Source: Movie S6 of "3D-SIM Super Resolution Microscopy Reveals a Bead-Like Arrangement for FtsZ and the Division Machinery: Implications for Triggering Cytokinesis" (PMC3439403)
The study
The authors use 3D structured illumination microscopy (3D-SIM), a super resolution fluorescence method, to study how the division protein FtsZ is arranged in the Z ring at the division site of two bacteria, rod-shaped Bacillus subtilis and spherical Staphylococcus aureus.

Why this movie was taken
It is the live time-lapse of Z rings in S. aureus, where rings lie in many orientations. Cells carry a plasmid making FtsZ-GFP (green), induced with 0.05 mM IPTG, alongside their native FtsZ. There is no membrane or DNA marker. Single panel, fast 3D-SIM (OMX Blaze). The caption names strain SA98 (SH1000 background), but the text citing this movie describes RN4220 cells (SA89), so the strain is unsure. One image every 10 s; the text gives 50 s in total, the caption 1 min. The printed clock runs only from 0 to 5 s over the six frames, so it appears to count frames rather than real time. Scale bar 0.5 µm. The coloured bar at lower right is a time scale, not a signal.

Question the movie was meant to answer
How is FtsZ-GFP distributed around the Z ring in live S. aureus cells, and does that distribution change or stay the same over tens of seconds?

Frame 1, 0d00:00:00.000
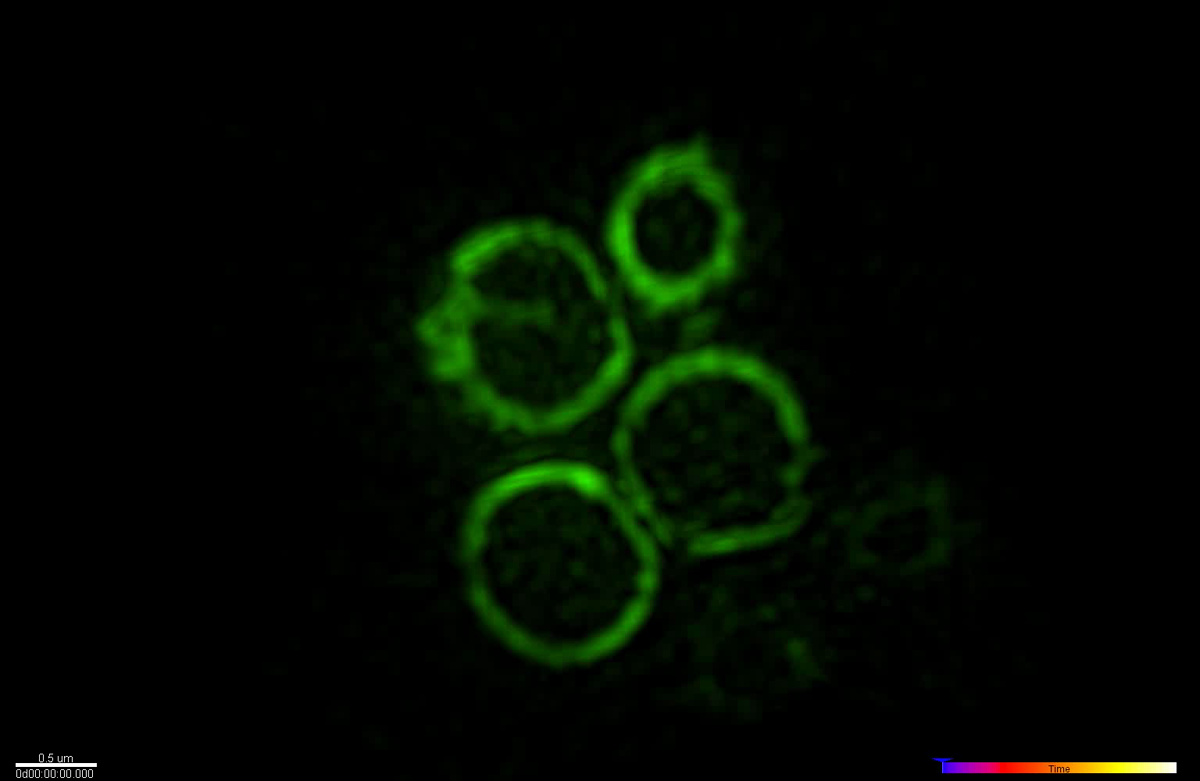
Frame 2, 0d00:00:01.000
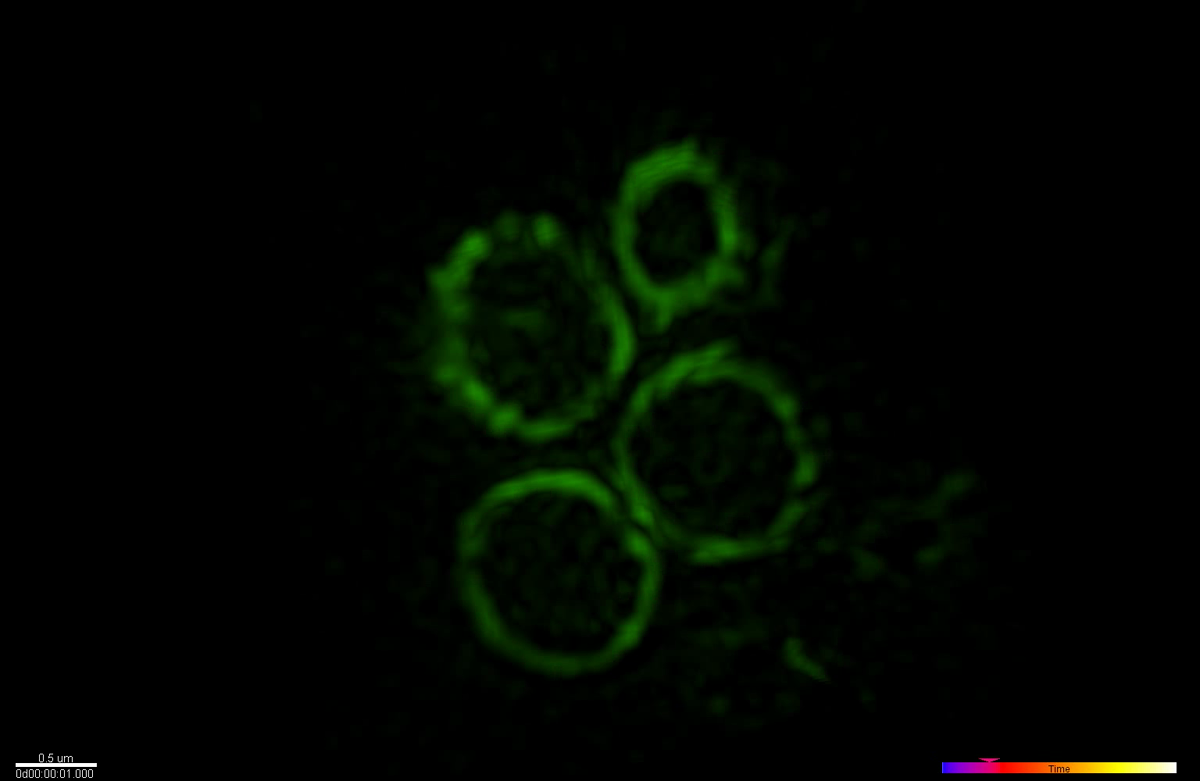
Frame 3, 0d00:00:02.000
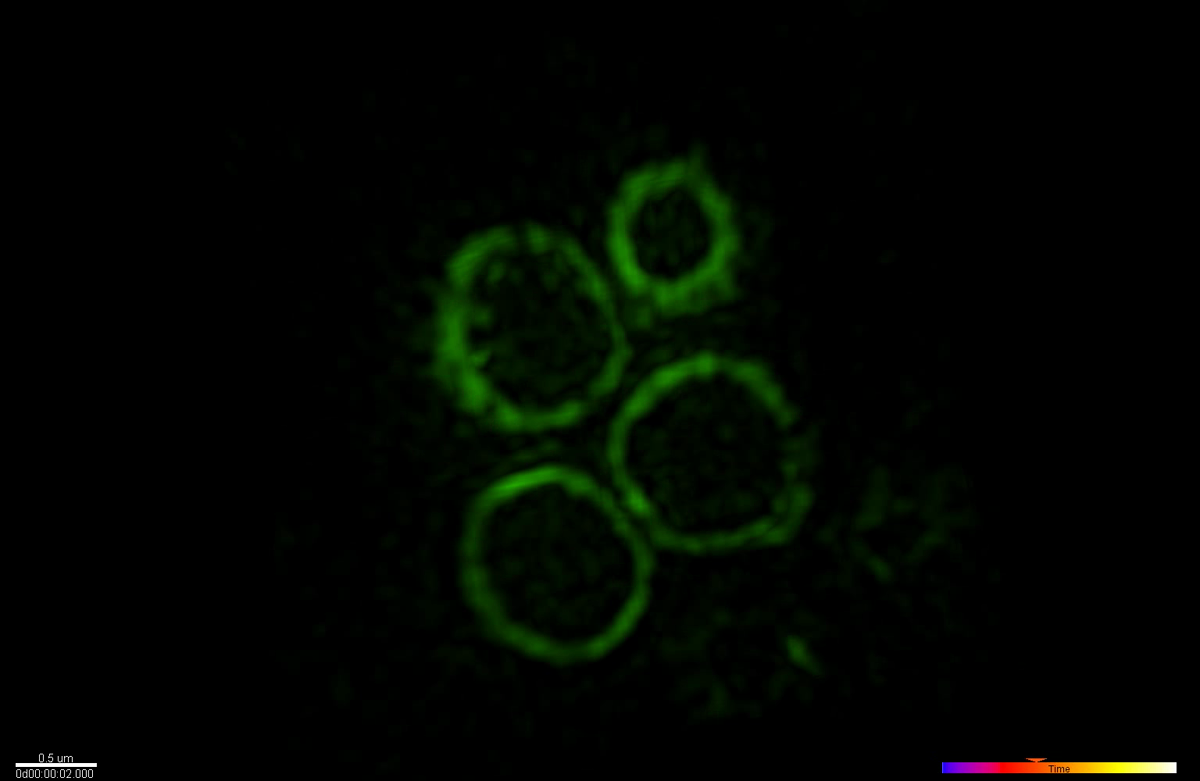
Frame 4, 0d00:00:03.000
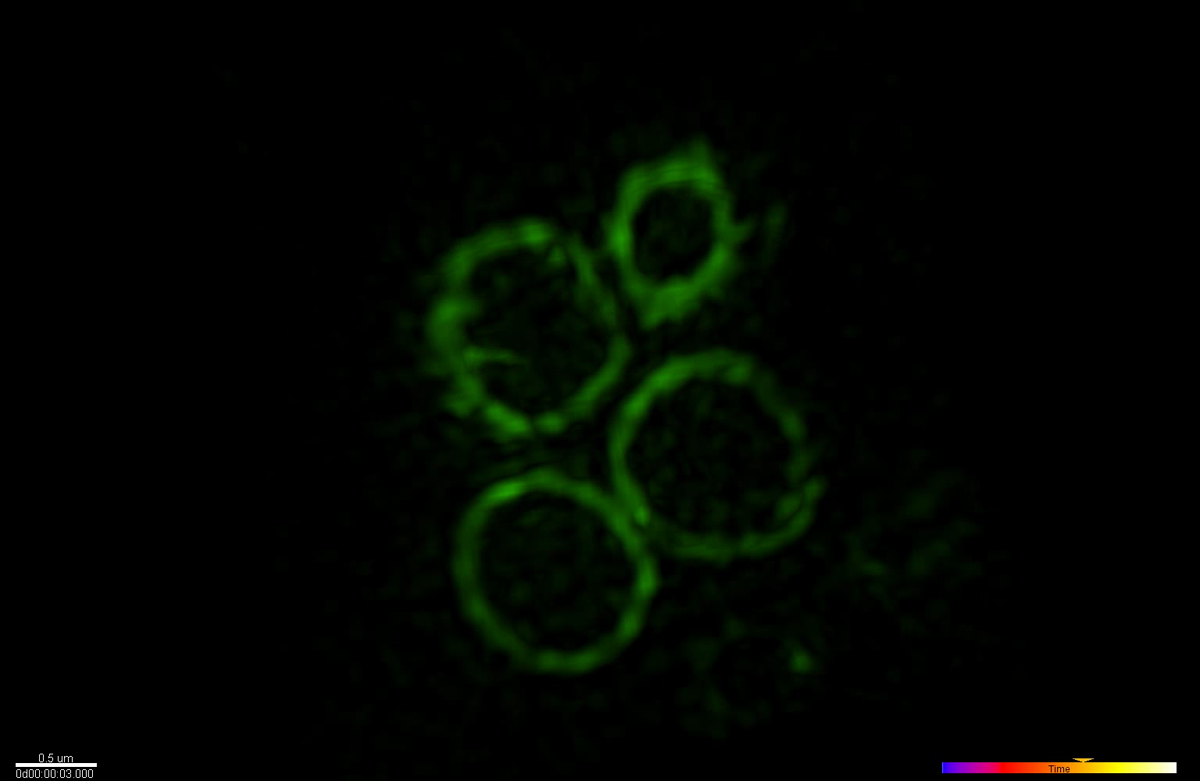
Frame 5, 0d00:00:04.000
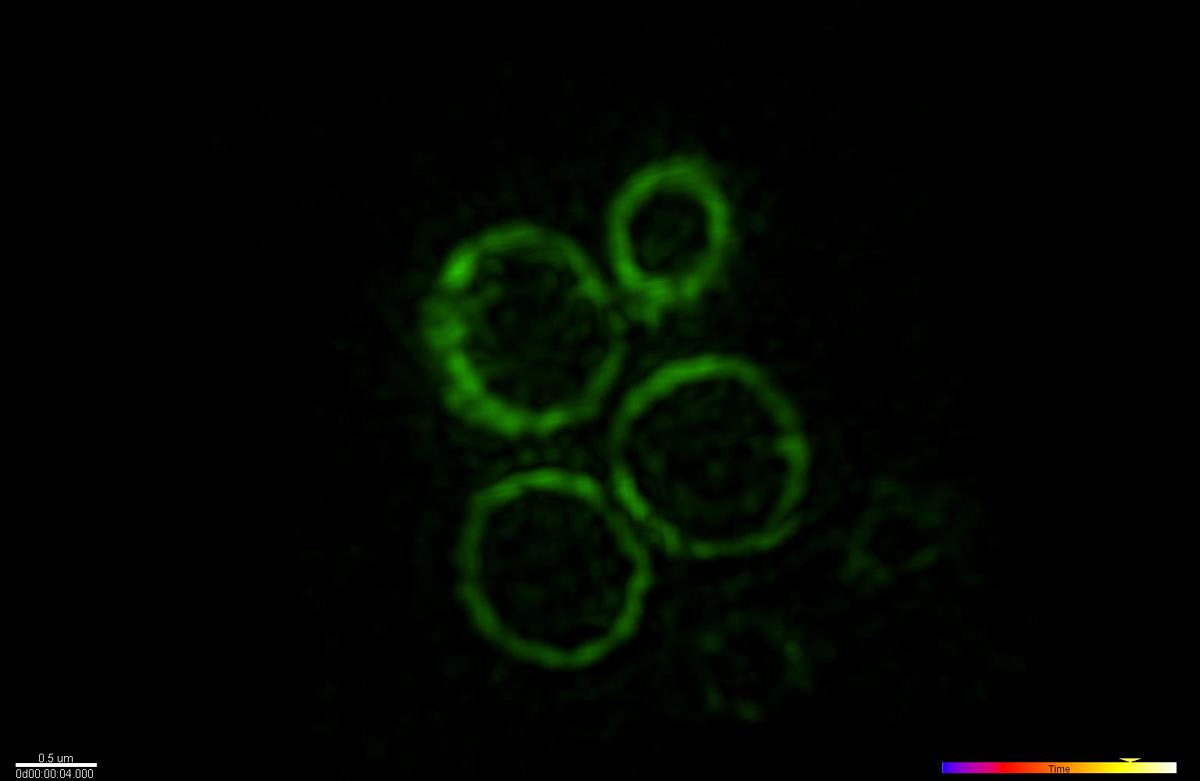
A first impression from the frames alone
FtsZ patterns partly alternate between odd and even images, across separate cells. Seen by eye: frames 1, 3 and 5 tend to show smoother arcs and a rounder smallest ring. Frames 2, 4 and 6 tend to show beads, splits, loose ends or breaks in the two upper wide rings and a more angular smallest ring. The lowest ring gains FtsZ beside its neighbour in frame 4, loses it in 5 and regains it in 6. It also sits slightly further from the smallest ring in frames 4 and 6 than in 3 and 5. The faint cells are more ring-like in frames 1 and 5 and streakier in 2 and 6. The match is imperfect: frame 3 keeps spurs and thin stretches, frame 1 has a broken outer side on one ring, and the lowest ring is smoothest in frame 6. Inference: separate cells have no obvious reason to turn over FtsZ in step, so a two-state acquisition effect (focus, stage, grating or drift phase) may cause part of the apparent remodelling. A shared biological cause such as a light response is less likely. The notes report the reversals as turnover without considering this pattern.

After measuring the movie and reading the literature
Picture size zigzags across six frames, FtsZ doesn't
In the six images of this one Staphylococcus aureus movie, all four cells' Z rings appear to grow and shrink together by 1-4% from image to image, probably an imaging or 3D-display effect, and once that is corrected no convincing alternation of the FtsZ pattern remains.

Limits first: this is one movie of six images. No odd-even split of six frames can reach p below 0.1, the split was picked by eye, and none of five other movies opened repeats it. Raw stacks, camera settings and fixed cells are missing, so the cause is untested.

The paper uses the movie to argue that FtsZ is redistributed around the Z ring of Staphylococcus aureus. The first reader saw images 1, 3 and 5 resemble one another, and likewise 2, 4 and 6, across separate cells.

Geometry does zigzag. All six distances between the four ring centres rise and fall in step, and five of six separate odd from even frames completely. A single isotropic rescaling fits: -0.7, +1.5, -2.5, +0.5, -0.8, +2.0%. It survives leaving out each ring, and an injected 2.5% is recovered. Ring radii agree only on average (larger even mean in four of four, complete separation in one), while scale fitted to single rings separates in three of four.

FtsZ pattern does not convincingly alternate. Pixel similarity first favours same-parity frames, but not after scale is fitted. Tracked profiles give a weak parity value ranked second of ten, and fifth of ten for fine structure; an added 5% alternation would have been several times larger. Roughness alternates in two of four rings, but in those it also follows brightness, so signal level may contribute.

My preferred cause, inferred, is small height changes between stacks seen through a perspective Imaris view. In Movie S3, all seven rings measured jump vertically together while axis labels stay still. Such shared jitter therefore exists, but it is irregular and perhaps too small for the effect here. An irregular jitter that happened to alternate over six frames is more likely than a two-state instrument cycle.

This does not overturn the paper. Scale correction restores only part of the similarity between successive frames (0.889 to 0.912). The remaining change could be fast FtsZ turnover, changing optical section or reconstruction noise: profiles are no less alike after 50 s than after 10 s. Figure 5A shows the same frames mirrored, without any test of shared change. SIMcheck gives the general caution about motion and intensity, while later work supports real FtsZ patch movement. A fixed-cell series viewed as plain z slices would settle the cause.

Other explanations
(1) Irregular jitter that alternates by chance over six frames: about 0.75 for the ORDER. For: best attainable p 0.1; S3 and S7 irregular. Against: 6 of 6 distances zigzag, though they share one cause.
(2) Two-state SIM phase, angle or stage cycle: about 0.2 for the order. For: 2 of 4 rings' texture follows it. Against: such errors should give stripes, not magnification (established knowledge); no parity in S3, S4, S5.
(3) Synchronised FtsZ turnover: about 0.02. For: weak rank 2/10 profile parity. Against: nothing at the 5% injected level; turnover cannot move cell centres.
(4) Real reversible swelling or movement of the cell cluster: about 0.03. For: radius evidence for magnification is weaker than spacing evidence (1 of 4 radii separated), so cells moving apart slightly is not strictly excluded. Against: single-ring scales separate in 3 of 4; isotropic reversals.
(5) Signal level as cause of the TEXTURE part: about 0.4. For: roughness falls with brightness in the two affected rings; totals 1, 0.66, 0.63, 0.66, 0.74, 0.62. Against: frame 3 is not bright yet smoother than its neighbours; order survives blurring. Cannot explain scale.
(6) Independent, unsynchronised FtsZ turnover behind the remaining changes: not excluded. Profile similarity is flat from 10 to 50 s, which fits turnover faster than 10 s, but also changing section or reconstruction noise.

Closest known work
Nearest: PMC4648340, SIMcheck (opened): motion, illumination variation and intensity changes during acquisition cause local 3D-SIM artefacts; same general caution, but it works on raw data and does not describe shared magnification jitter in a rendered time-lapse. What is left as new is only a quality-control note on this movie. PMC3439403 (source; opened): same frames read as FtsZ redistribution, no test for changes shared between cells. PMC10994846 (opened): FtsZ/EzrA patches treadmill in S. aureus, imaged every 3 s; supports real fast dynamics, nothing on synchrony. PMC11621023 (abstract only): motion artefacts in multi-shot imaging including 3D-SIM. Searches on perspective rendering, focus drift and Imaris distortion found nothing closer.

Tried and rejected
First ring fit had wrong starting centres and is discarded for a check. The first S3 position test (crude centroids, inter-ring correlation 0.03) was wrong: registration gives 0.85 with the injected shift showing as expected, and static labels confirm the rings move. The first report used S7 as support for global scale jitter; sub-regions disagree, so this is withdrawn. The slightly rotated S13 border is also dropped as evidence of perspective, since rotation alone explains it. Pixel-grid pitch cannot test rendering. Figure 5A sizes were read by eye only.

